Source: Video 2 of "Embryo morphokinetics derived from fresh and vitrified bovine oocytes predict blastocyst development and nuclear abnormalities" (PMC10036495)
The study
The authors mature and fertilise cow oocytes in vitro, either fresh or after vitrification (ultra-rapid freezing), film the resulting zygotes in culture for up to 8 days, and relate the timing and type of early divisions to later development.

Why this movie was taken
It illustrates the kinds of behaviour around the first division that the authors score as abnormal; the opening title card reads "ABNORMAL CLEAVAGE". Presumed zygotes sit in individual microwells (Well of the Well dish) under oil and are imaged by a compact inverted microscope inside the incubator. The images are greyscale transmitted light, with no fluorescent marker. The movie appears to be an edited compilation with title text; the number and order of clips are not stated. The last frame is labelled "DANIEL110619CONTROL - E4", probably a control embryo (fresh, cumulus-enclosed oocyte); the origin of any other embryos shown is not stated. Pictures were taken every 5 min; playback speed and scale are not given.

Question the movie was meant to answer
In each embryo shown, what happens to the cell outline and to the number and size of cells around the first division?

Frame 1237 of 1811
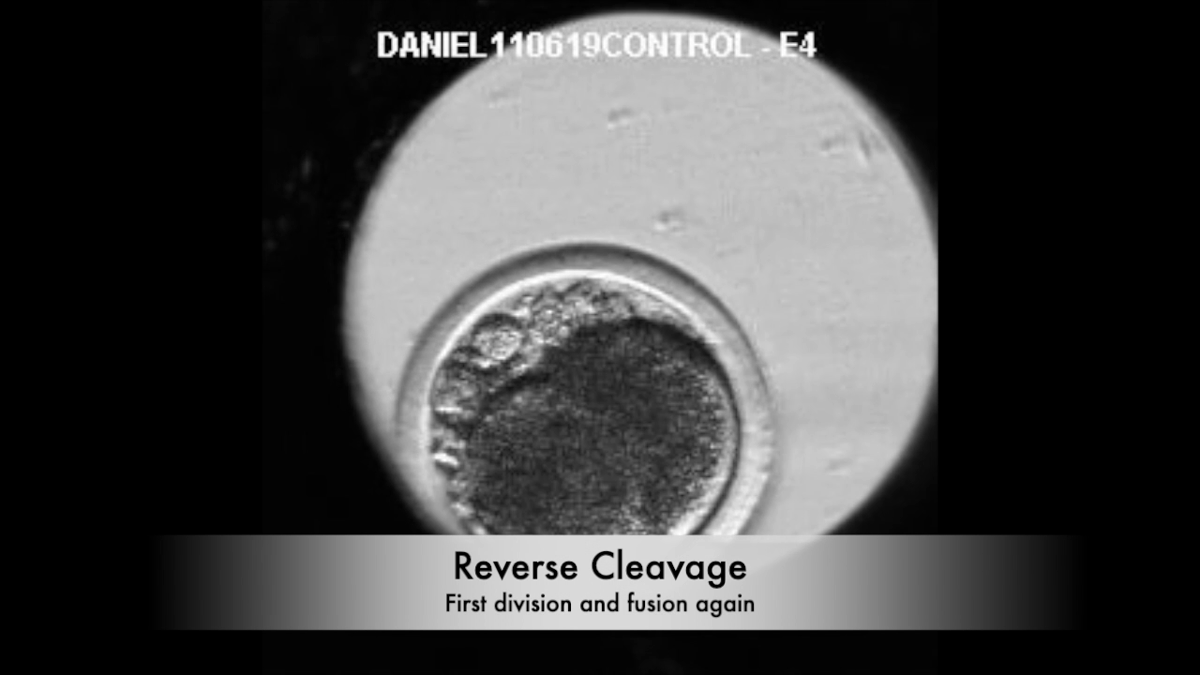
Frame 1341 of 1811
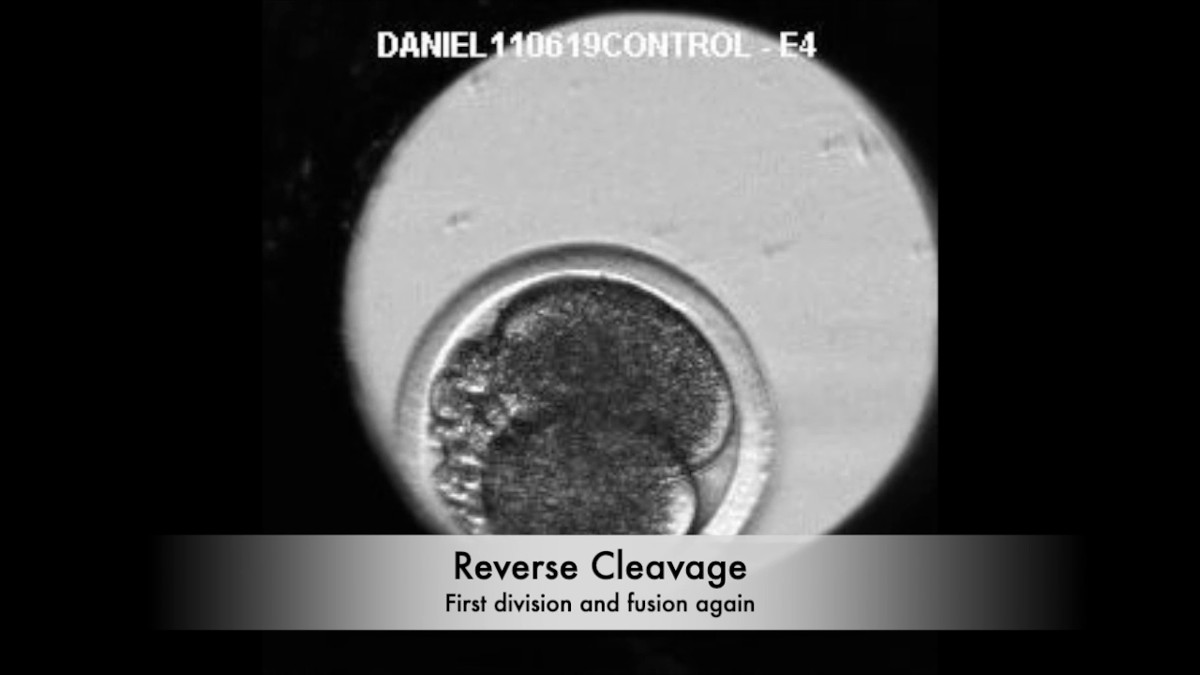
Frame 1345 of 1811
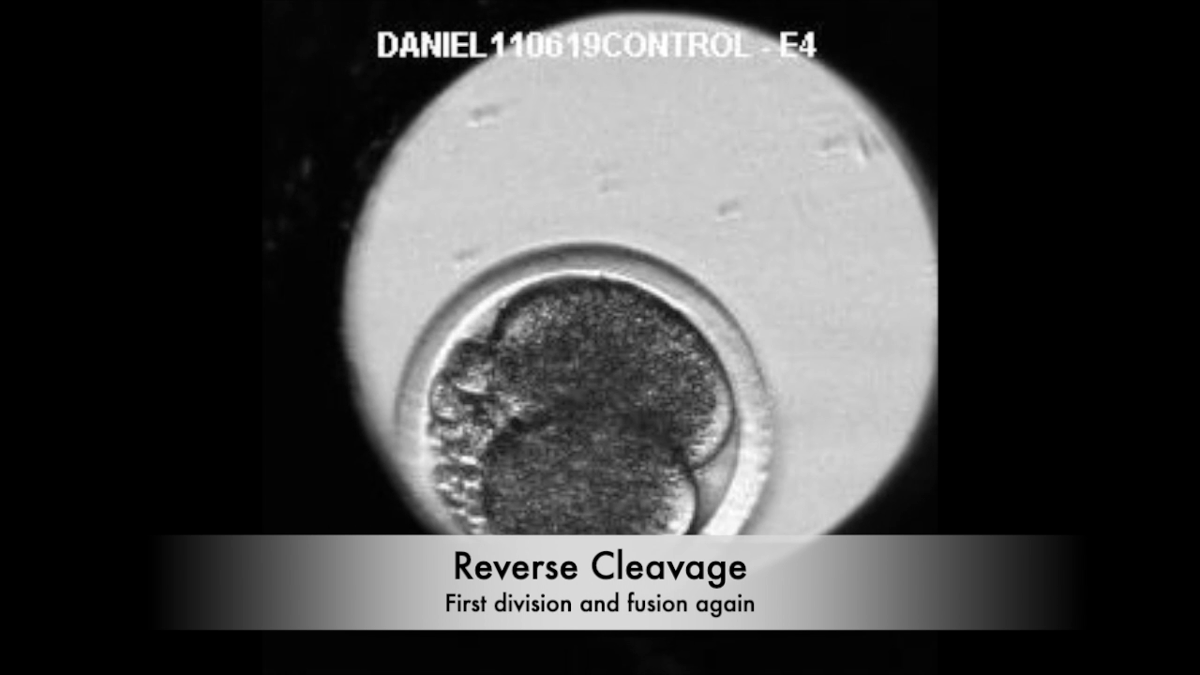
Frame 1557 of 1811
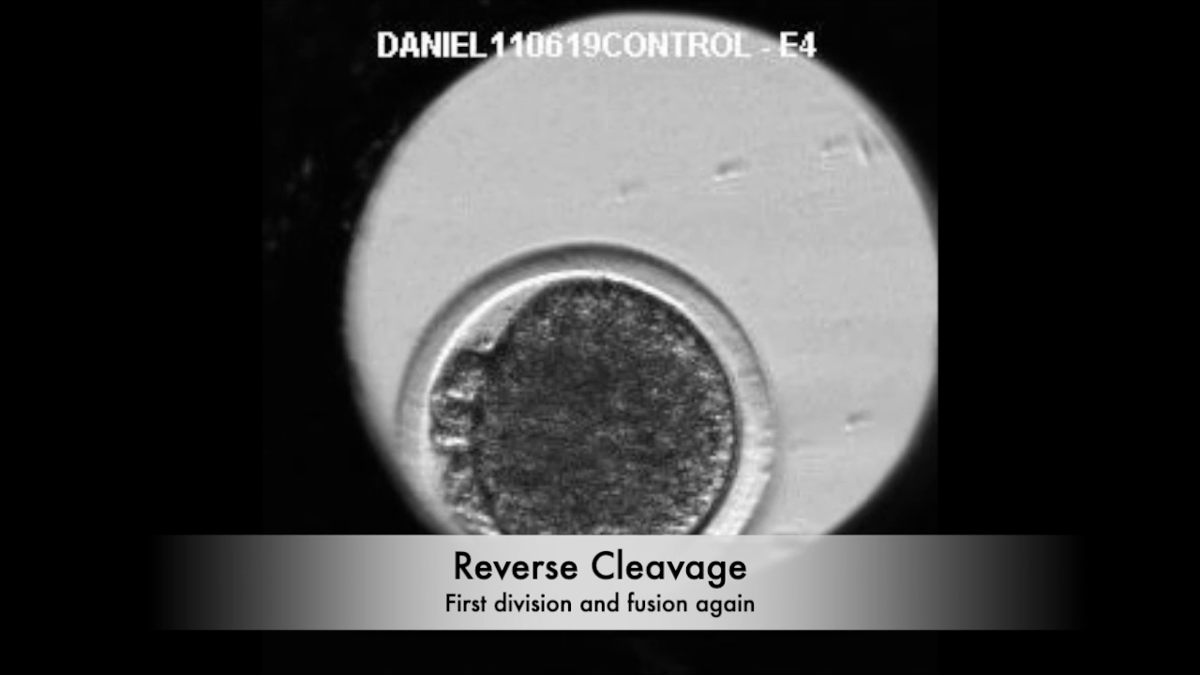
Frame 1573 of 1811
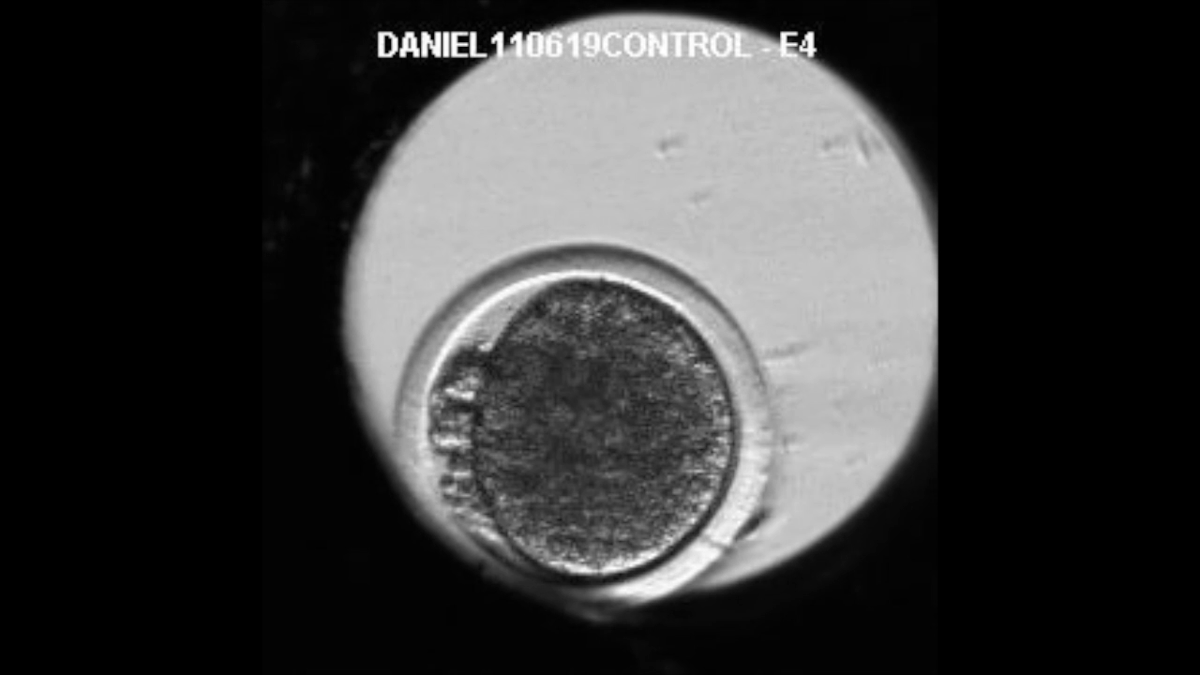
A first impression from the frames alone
Two apparently settled blastomeres become one cell abruptly and late, not by gradual furrow retreat. Seen: E4 notches near 1217, holds two rounded cells with an arc-shaped boundary, and loses boundary and flank cleft between 1513 and 1517, about 300 frames after the notch. It then stays single to 1809. Known: a furrow with no stabilised midbody usually regresses fairly soon after ingression. Inference: such a late, fast loss suggests a persistent open bridge that suddenly widened, or true membrane fusion between closed cells. The caption names the event but not its delay or speed.

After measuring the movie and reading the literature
Two-cell cow embryo abruptly becomes one again
In one filmed cow embryo, the wall between its first two cells stayed in place for what was probably at least six hours, vanished within a few pictures, and left a single cell that did not divide again while filmed.

A fertilised cow egg normally divides into two cells, and each divides again some hours later. Embryo E4 divided and then became one cell again. The authors label this reverse cleavage, so the event is theirs. The question is whether its lateness and speed are real, and what they imply.

Tests that would decide the cause cannot be run on this movie: there is no membrane or chromatin label, no dye transfer and no focal stack. Only one embryo shows the event (1 of 1), and the other clips show further cleavage (2 of 2 in this movie; first clip of the normal-cleavage movie).

What is seen is firm. E4 notches at 1213-1217. From about 1340 the dark line between its two rounded cells and the cleft at their flank hardly move for about 170 frames. The line is about 15 grey levels darker than its surroundings, 24 just before the loss, and at background by 1517-1521, where boundary-free cytoplasm gives 2.6 +/- 2.4. The late rise may be template bias, and a simpler measure that averaged across the curve missed the loss. Sharpness of the shell does not jump, and the cell stays single for 292 frames, so focus, rotation and editing are poor explanations.

The movie has no clock. Image content changes at every kept step, so 300 frames probably cover at least 75 five-minute pictures, about 6 hours. The loss is bracketed within 12 movie frames.

I tested whether the loss falls when a second division is due. The evidence is mixed. One comparison embryo redivides after about 256 frames, near E4's 300, but it is itself abnormal. The other has a strong disturbance at about 150 frames and a clear one at about 320. The normal embryo shows 155 frames at an unknown speed. With 1 of 2 clean matches, and no mitosis or redivision in E4, this remains a guess.

The first reader argued that such a late loss is odd. In mouse, sister blastomeres exchange protein for about 15 hours after the two-cell shape appears, so the delay does not separate an open bridge from true fusion. I lean to late failure of cytokinesis (about 50%) over membrane fusion of closed cells (about 30%).

The paper reports 5 such zygotes of 313 and draws the event in Figure 5, without delays or speeds in what I read. The nearest paper opened, PMC9604948, shows the same bovine event with time stamps and names both causes. What is left as new is one measured example.

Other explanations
(1) Membrane fusion of fully closed blastomeres, about 30%. For: source definition is complete division then refusion; other papers name fusion as one route. Against: closure cannot be shown in transmitted light. (2) Deep constriction that never fully divided the cell and relaxed, about 15%. For: one focal plane; fragments hide the left end and the caption hides the lower cell. Against: long dark line, both bodies rounded. (3) Rotation, focus or editing artefact, about 5%. Against; flank cleft also fills and the state lasts 292 frames. Not exclusive of these: pseudo-cleavage without nuclei, parthenogenetic activation, or a dying embryo; nuclei are not visible and the embryo does not divide again.

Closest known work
Nearest: PMC9604948 (opened at passages): bovine, 5-min imaging, two blastomeres becoming one, Fig 2 e-e'' with time stamps, attributed to fusion or cytokinesis failure. Same event; I did not see its figure, which may contain the delay. Left as new: only the measured speed and persistence of the boundary in one embryo. PMC9670144 (opened): bovine, fusion of already divided blastomeres. PMC13256426 (opened): bovine, merged again into one cell. PMC9356443 (opened): human, refusion before 8 cells in 400 of 1,453 blastocysts (reported there as 25.9%). PMC8843819 (opened): mouse, first cytokinesis completes about 15 h after two-cell formation; not about reverse cleavage. PMC4831697 (opened): nothing relevant found in the passages searched. Liu 2014 and Balakier 2000 are cited there but were not opened.

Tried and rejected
Timing with a second mitosis: notch to loss is about 300 frames in E4. E8-2044 redivides after about 256 (257 to 513). E8-110619 is ambiguous: a strong disturbance at about 953-985, roughly 150 frames after its 809 cleavage, then a clear shape change at about 1129, 320 frames after. Clean match 1 of 2, on an assumed shared playback rate; claim withdrawn from the plain sentence. Supplementary Video 1 gives 155 frames, which does not match unless its speed differs. Playback rate from period-3 differences: also seen in static label and caption, so codec and source cannot be separated. Cytoplasm stilling before the loss (texture correlation 0.64 to 0.72): similar small rise before the last events in both E8 clips, but none before E4's own first cleavage or the E8-110619 event at 960, and it shifts when the caption leaves; not used. Late boundary darkening: possible template bias; not used as evidence for mitosis. Column contrast: failed. Cell area: masks include fragments, solidity 0.86-0.93; not used.

